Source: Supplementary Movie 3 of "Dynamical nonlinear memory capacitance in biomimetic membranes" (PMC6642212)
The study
The authors build artificial membranes from two lipid-coated water droplets in oil, apply voltages through electrodes, and measure the electrical properties and geometry of the interface between the droplets. No cells are filmed.

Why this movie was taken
It is one of three movies showing the assembly step in different oils (decane, hexadecane, squalene); by its caption and file order this is the squalene one. The droplets (about 200 nL each in the paper) contain salt buffer and liposomes of the synthetic lipid DPhPC, and are held on silver/silver chloride wire electrodes with agarose-coated ball ends. The wires are about 125 µm in diameter. Nothing in the frames is labelled. The view is a single greyscale panel, apparently bright-field from below as described in the methods, with no fluorescent marker. The supplement describes it as real-time and at zero membrane potential. No clock or scale bar is seen in the frames supplied.

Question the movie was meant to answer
How do the two droplets and any contact between them behave over time in this oil when no voltage is applied?

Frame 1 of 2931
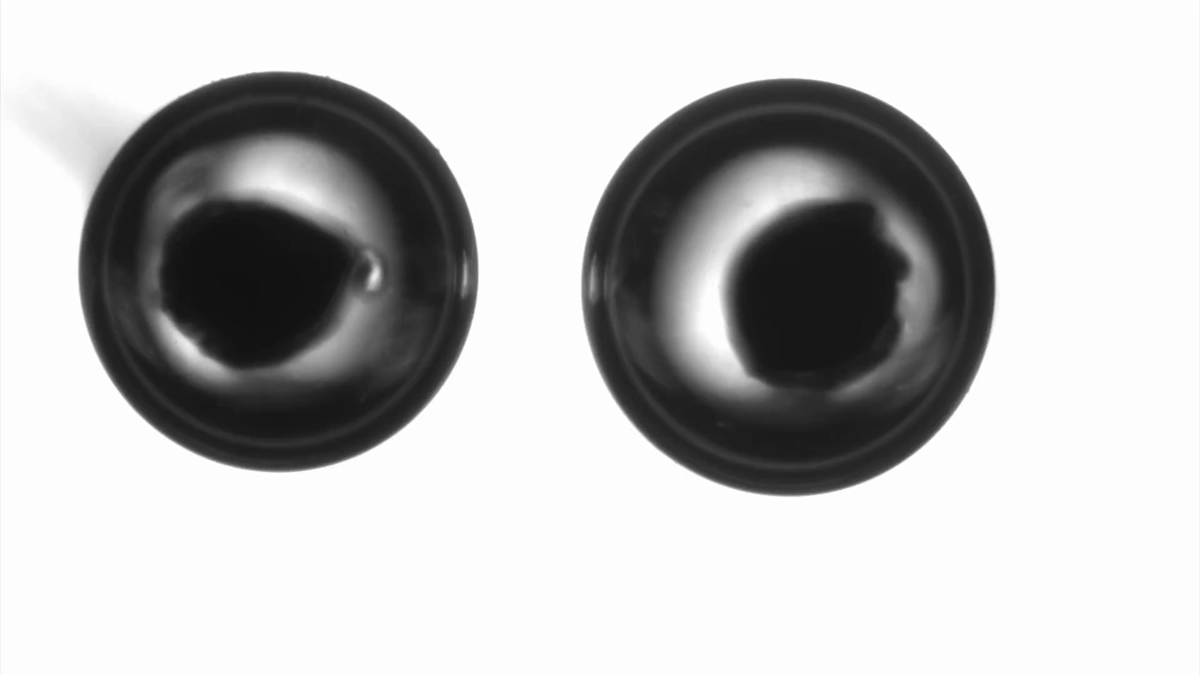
The system is a minimal model of a cell membrane, made from two salt-buffer droplets in oil, each hanging on an agarose-coated electrode. DPhPC liposomes inside each droplet supply lipid to its surface, where the molecules pack into a monolayer with headgroups in the water and branched tails in the oil. When two such monolayers meet and the oil between them drains, their tails can come together as a bilayer, the insulating core that cell membranes share. The droplets then adhere, because the bilayer costs less energy than the two separate monolayers. The oil matters: in other work, squalene, a bulky molecule, is largely excluded from between the tails, leaving a thinner membrane and usually stronger adhesion than small alkanes such as decane. With no voltage to pull the droplets together, the movie tests what lipid and oil do by themselves.

At present there is no membrane. Each droplet is a complete, nearly circular body around its dark electrode end, and a clear gap of oil about a quarter of a droplet wide separates them. The smooth outlines show interfacial tension setting their shape, with no flattening where they face each other. Monolayers are probably assembling or already in place, but they are molecules thick and cannot be resolved here.

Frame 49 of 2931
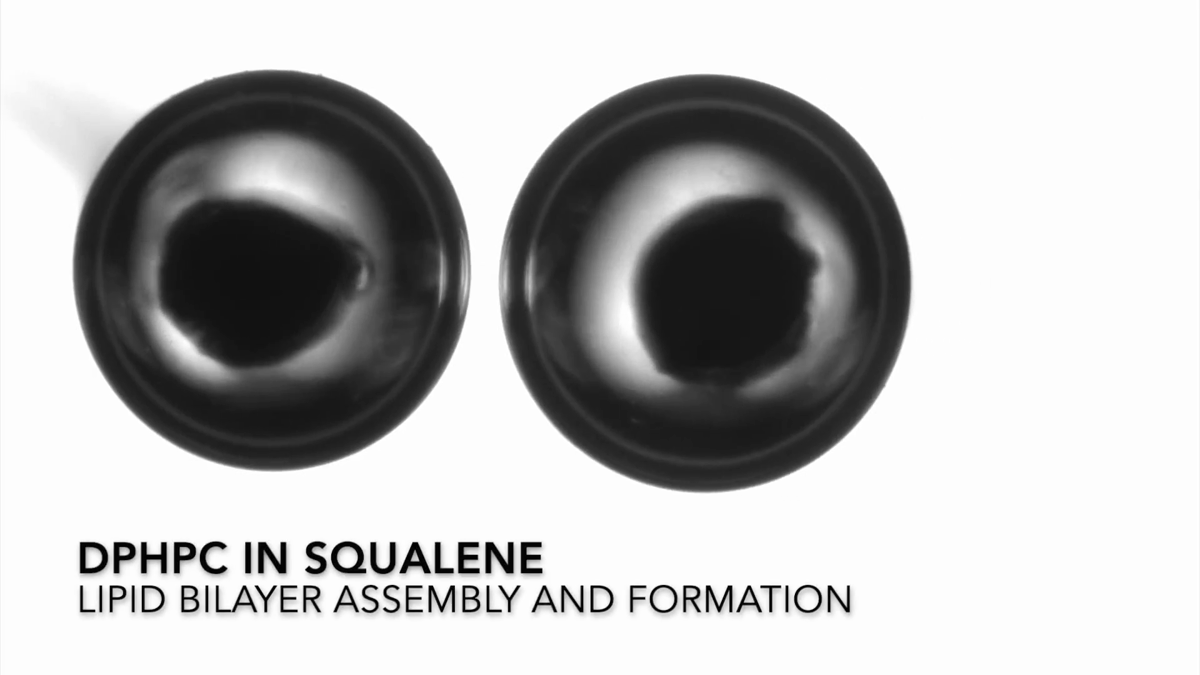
The droplets are being brought together mechanically, and no adhesion is acting yet. The right-hand droplet stays still for roughly the first half of the interval, then moves toward its partner together with its electrode in a step that speeds up and slows again just before the end, narrowing the oil gap from about a quarter of a droplet width to under a tenth. The electrode leads slightly inside its droplet, as expected if a manipulator tows the wire while viscous oil drags on the water. The other droplet shifts slightly away while its electrode hardly moves, probably pushed by oil displaced ahead of the approaching one.

Both facing surfaces remain round, so there is still no contact and no bilayer. Attraction between monolayers acts over nanometres, far less than this gap, so it cannot explain the approach. The pause may give lipid more time to pack at the interfaces, which would protect the droplets from merging on contact. The on-screen title confirms that the oil is squalene.

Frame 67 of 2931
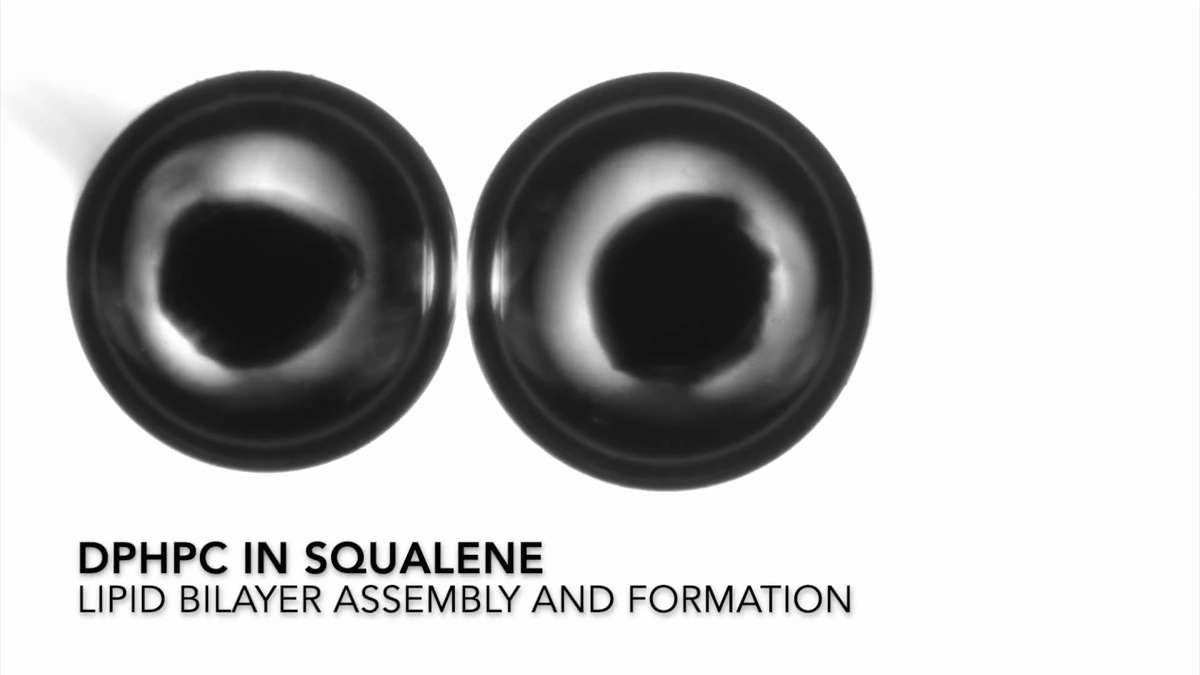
The oil between the droplets now resists the approach, but they have not touched and no bilayer has formed. The right-hand electrode keeps advancing and slows toward the end, yet the gap closes by only about half the distance it travels. Its own droplet lags behind it, while the other droplet retreats around an almost stationary electrode. Squalene is viscous and has to escape sideways through a narrowing gap, so pressure probably builds there and pushes both interfaces back.

The facing surfaces flatten during this approach: each ends about 2–3% of a droplet width short of where a round droplet would reach, and both droplets become narrower along the line of approach. Such a flattening, before any contact, fits oil pressure working against interfacial tension. Adhesion would instead draw the surfaces together.

A thin bright strip of oil still separates them, under 3% of a droplet width, or roughly 20 µm if each holds about 200 nL. That is thousands of times a bilayer's thickness, so the two monolayers cannot yet attract each other appreciably.

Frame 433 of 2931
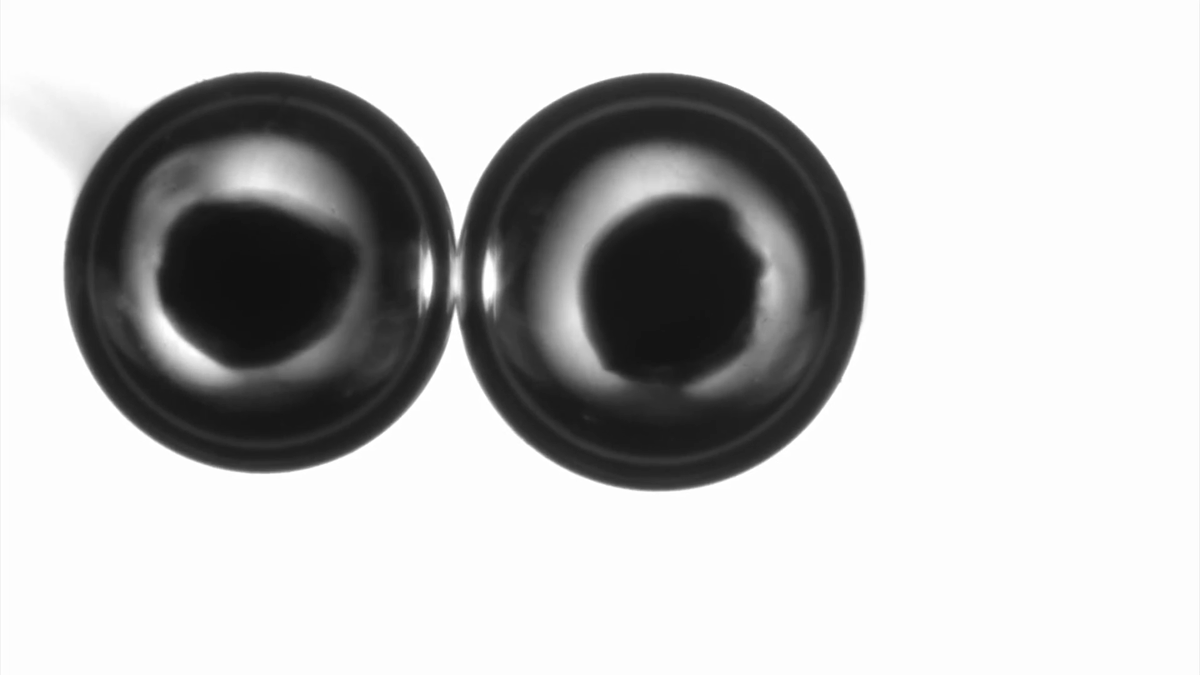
The droplets now press against each other across a very thin oil film, and that film appears to be draining before any bilayer zips up. The right-hand electrode finishes its advance within the first few frames and then stays put. Over roughly the first fifth of the interval the visible gap closes, until the outlines meet in sharp notches on either side of a facing zone about a sixth of a droplet width across. After that, the electrodes and notches barely move, while the strip between the droplets dims slightly.

The droplets do not merge, which fits lipid monolayers already covering both surfaces. The facing zone neither widens visibly nor opens a clear contact angle, as adhesion would make it do. Probably viscous squalene is escaping slowly through a film too thin to resolve here. A small bilayer patch cannot be excluded without capacitance data.

The flattened faces relax only by about a fifth after motion stops, so the transient oil pressure of the approach cannot be their only cause. Steady compression between the wires, passed on through the trapped film, probably holds them.

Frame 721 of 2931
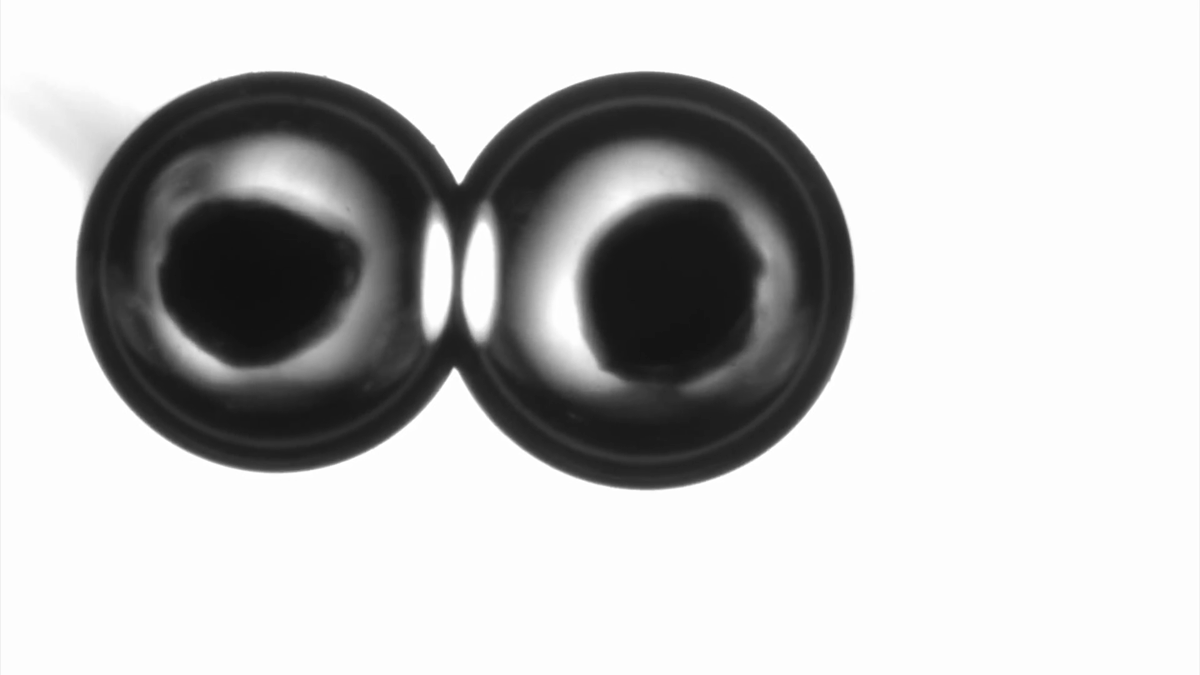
The two monolayers have now very probably joined into a bilayer, and it is zipping outward, pulling the droplets together by adhesion. For the first half of the interval nothing visibly changes, which supports the earlier reading of slow drainage through viscous squalene. Then the bright oil strip in the facing zone darkens and the notches spread apart, to about a quarter of a droplet width and then to nearly half, still growing at the end.

The electrodes stay put while both droplets slide inward around them, so the manipulator is not causing this, and with no applied voltage neither is electrical attraction. Once a patch forms, its lower energy than two monolayers probably pulls its rim outward, expelling oil from the surrounding wedge. The notches open into a clear contact angle, as that imbalance of tensions predicts.

The droplets keep separate, notched outlines instead of rounding into one, so the membrane holds. Its thickness and sealing cannot be judged here.

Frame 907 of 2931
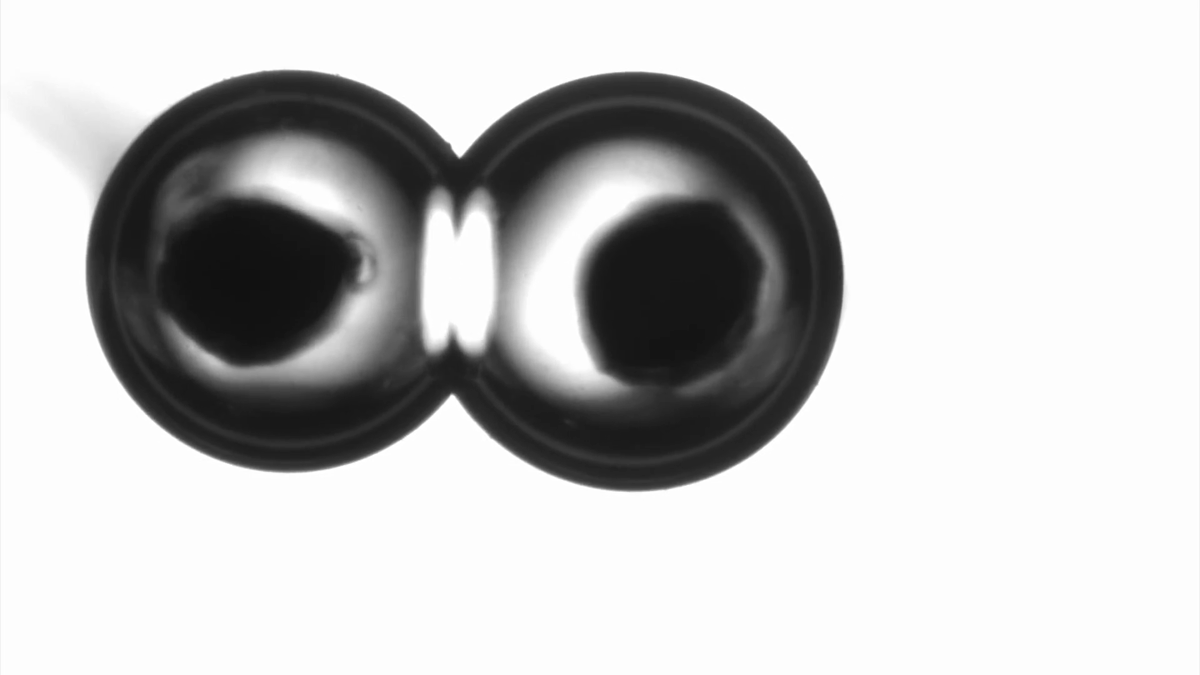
The bilayer keeps growing outward, but more slowly, as adhesion draws the droplets toward a balance of tensions. The notches spread from just under half a droplet width to nearly three-fifths, with the gain per unit time falling to roughly a third by the end. If the contact is circular, its area has grown by about two-thirds. Both droplets still slide inward around stationary electrodes, so zipping continues without help from the manipulator.

The slowing probably reflects a shrinking driving force: as the contact angle opens, the monolayer tensions pull outward less effectively against the bilayer's tension. Viscous squalene leaving the rim adds drag. The outlines suggest each monolayer's angle to the membrane has risen from about 27° to 35°, though the wires make this approximate.

The dark band between the droplets' bright windows clears from the centre outward. This probably marks changing refraction as the oil groove becomes shallower, not fusion, because both notches persist.

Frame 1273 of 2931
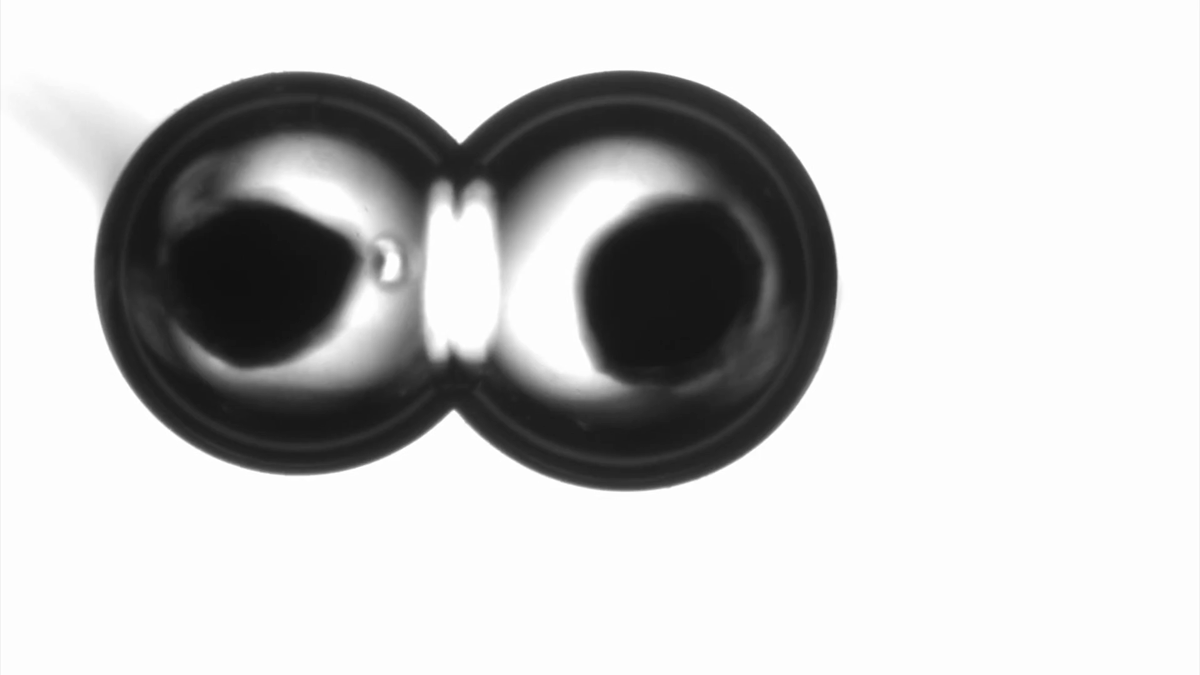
The bilayer is still zipping outward but is closing in on its mechanical balance. The notches at its rim spread from just under three-fifths to about two-thirds of a droplet width. Most of that gain comes in the first half, and a slow creep remains at the end. If the contact is circular, the membrane has gained roughly a quarter in area, and each monolayer's angle to it has opened to about 40°. This supports a fading driving force with viscous drag at the rim; the two cannot be separated here.

Both electrodes keep their places while the droplets slide in around them. The dark rim of the left droplet now covers the outer side of its electrode, which makes the wire end look shifted although its lower outline has not moved.

A small round body, which also lay beside that electrode's tip at the start of the movie, comes clear of the tip again. At first it moves only with its droplet, then drifts ahead of it toward the membrane. It may be a bubble, trapped oil or shed agarose. It speeds up while zipping slows, so membrane growth alone probably does not drive it. The persistent notches still argue against fusion.

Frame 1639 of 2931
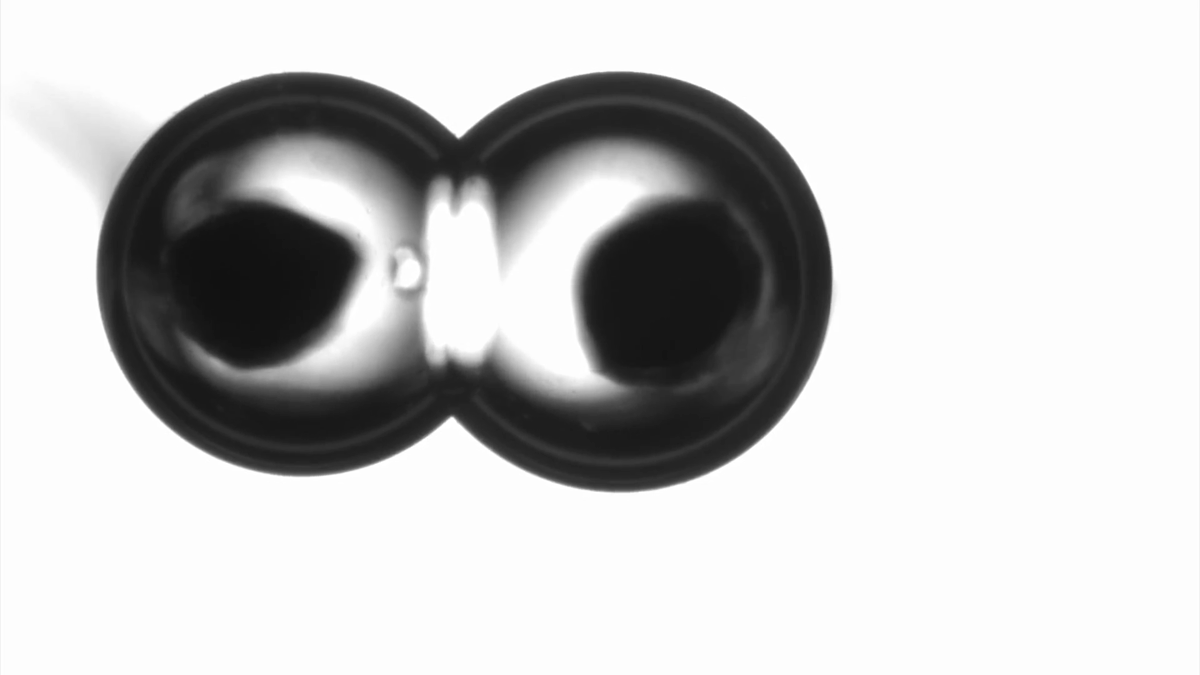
The bilayer is still creeping outward, and adhesion is now close to balanced by the membrane's own tension. Over about the same time as the last interval, the notches at its rim spread by only some 4–5%, to just over two-thirds of a droplet width. That would be roughly 9% more area for a circular contact, less than half the previous gain. Each monolayer's angle to the membrane has opened to about 43°. If that were the final balance, the bilayer would cost roughly a quarter less energy than the two monolayers it replaces.

Both droplets still edge inward around electrodes that barely move. Viscous squalene leaving the rim probably slows this last approach, and the sharp notches show that the droplets have not fused.

The small body keeps moving toward the membrane, mainly in the second half, though zipping does not speed up. Internal flow or buoyancy along the curved interface may carry it.

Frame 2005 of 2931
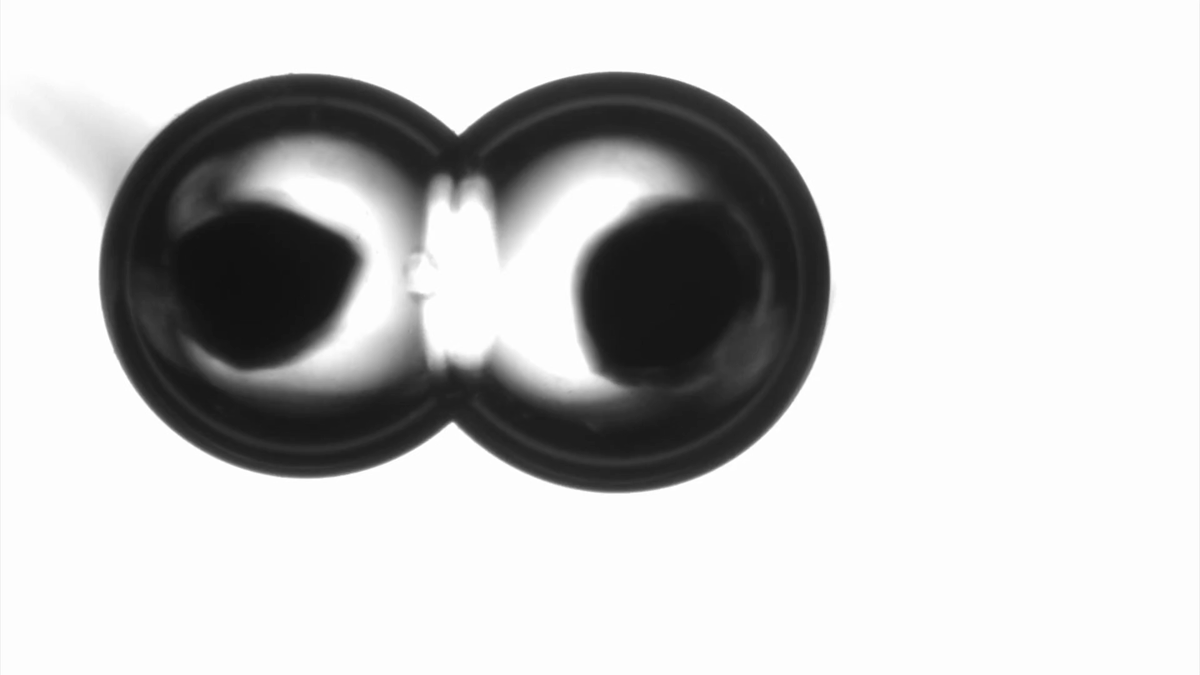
The bilayer keeps creeping toward mechanical balance, with adhesion adding a little more membrane. The notches at its rim spread by another 3%, to just under 70% of a droplet width, or about 6% more area if the contact is circular. That is roughly 70% of the previous interval's gain over the same time, so the growth is slowing only gently. The far ends of the droplets still draw in slightly while the electrodes barely move, so this is residual zipping rather than pushing.

Each monolayer's angle to the membrane is now about 44°, only a degree or so higher, which is within the uncertainty of reading the outlines. The earlier estimate of a bilayer costing roughly a quarter less energy than two monolayers therefore holds, perhaps as a slight underestimate. Slow drainage of squalene at the rim probably sets the remaining pace.

The small body drifts on and now overlaps the edge of the bright central window, still short of the membrane plane in projection. The contact shows no visible response, and the notches stay sharp, so the membrane holds.

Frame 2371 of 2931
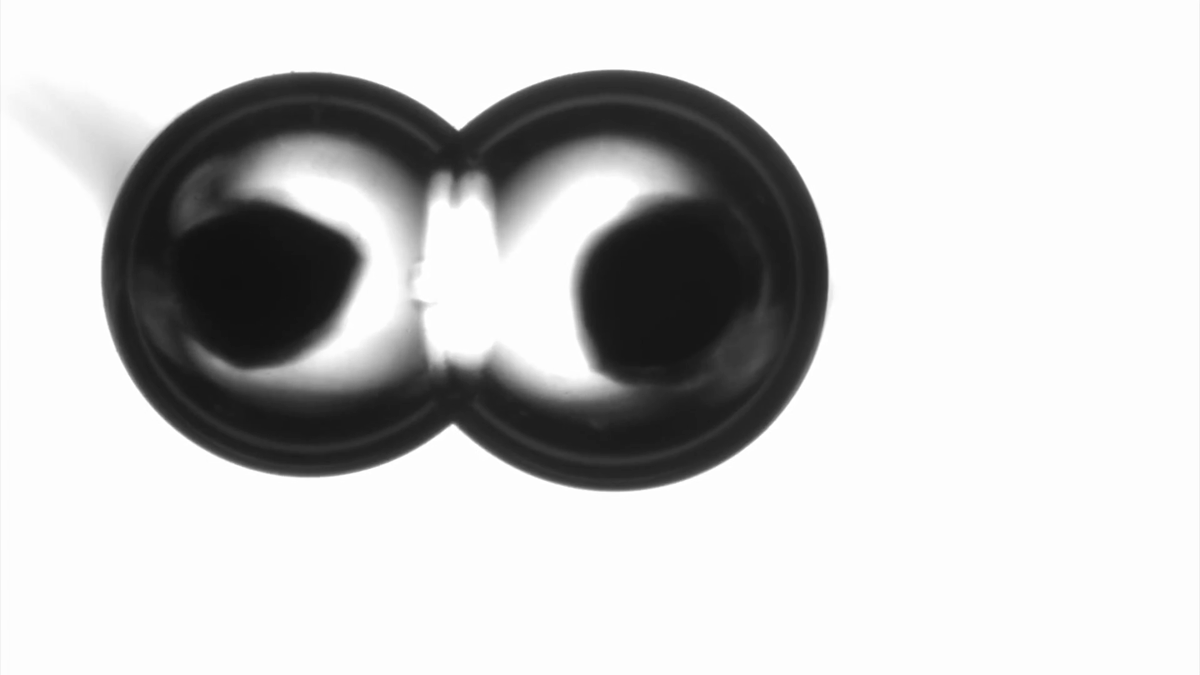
The bilayer is still growing slowly as adhesion and membrane tension approach balance. The notches at its rim spread by a little over 2%, to around 71% of a droplet width, or nearly 5% more area for a circular contact. The far ends of the droplets draw in by a matching small amount while the electrodes stay put. The gain is steady through the interval and about three-quarters of the last one, so zipping is slowing gradually rather than stopping. Each monolayer meets the membrane at about 45°, so the bilayer probably costs a little over a quarter less energy than the two monolayers. The creep fits a weakening driving force and slow squalene drainage at the rim, though slow lipid adsorption that lowers monolayer tension could also shift the balance.

The small body shifts slightly along the contact and partly disappears against the bright window, where saturation hides whether it reaches the membrane. The notches stay sharp, so the droplets remain unfused.

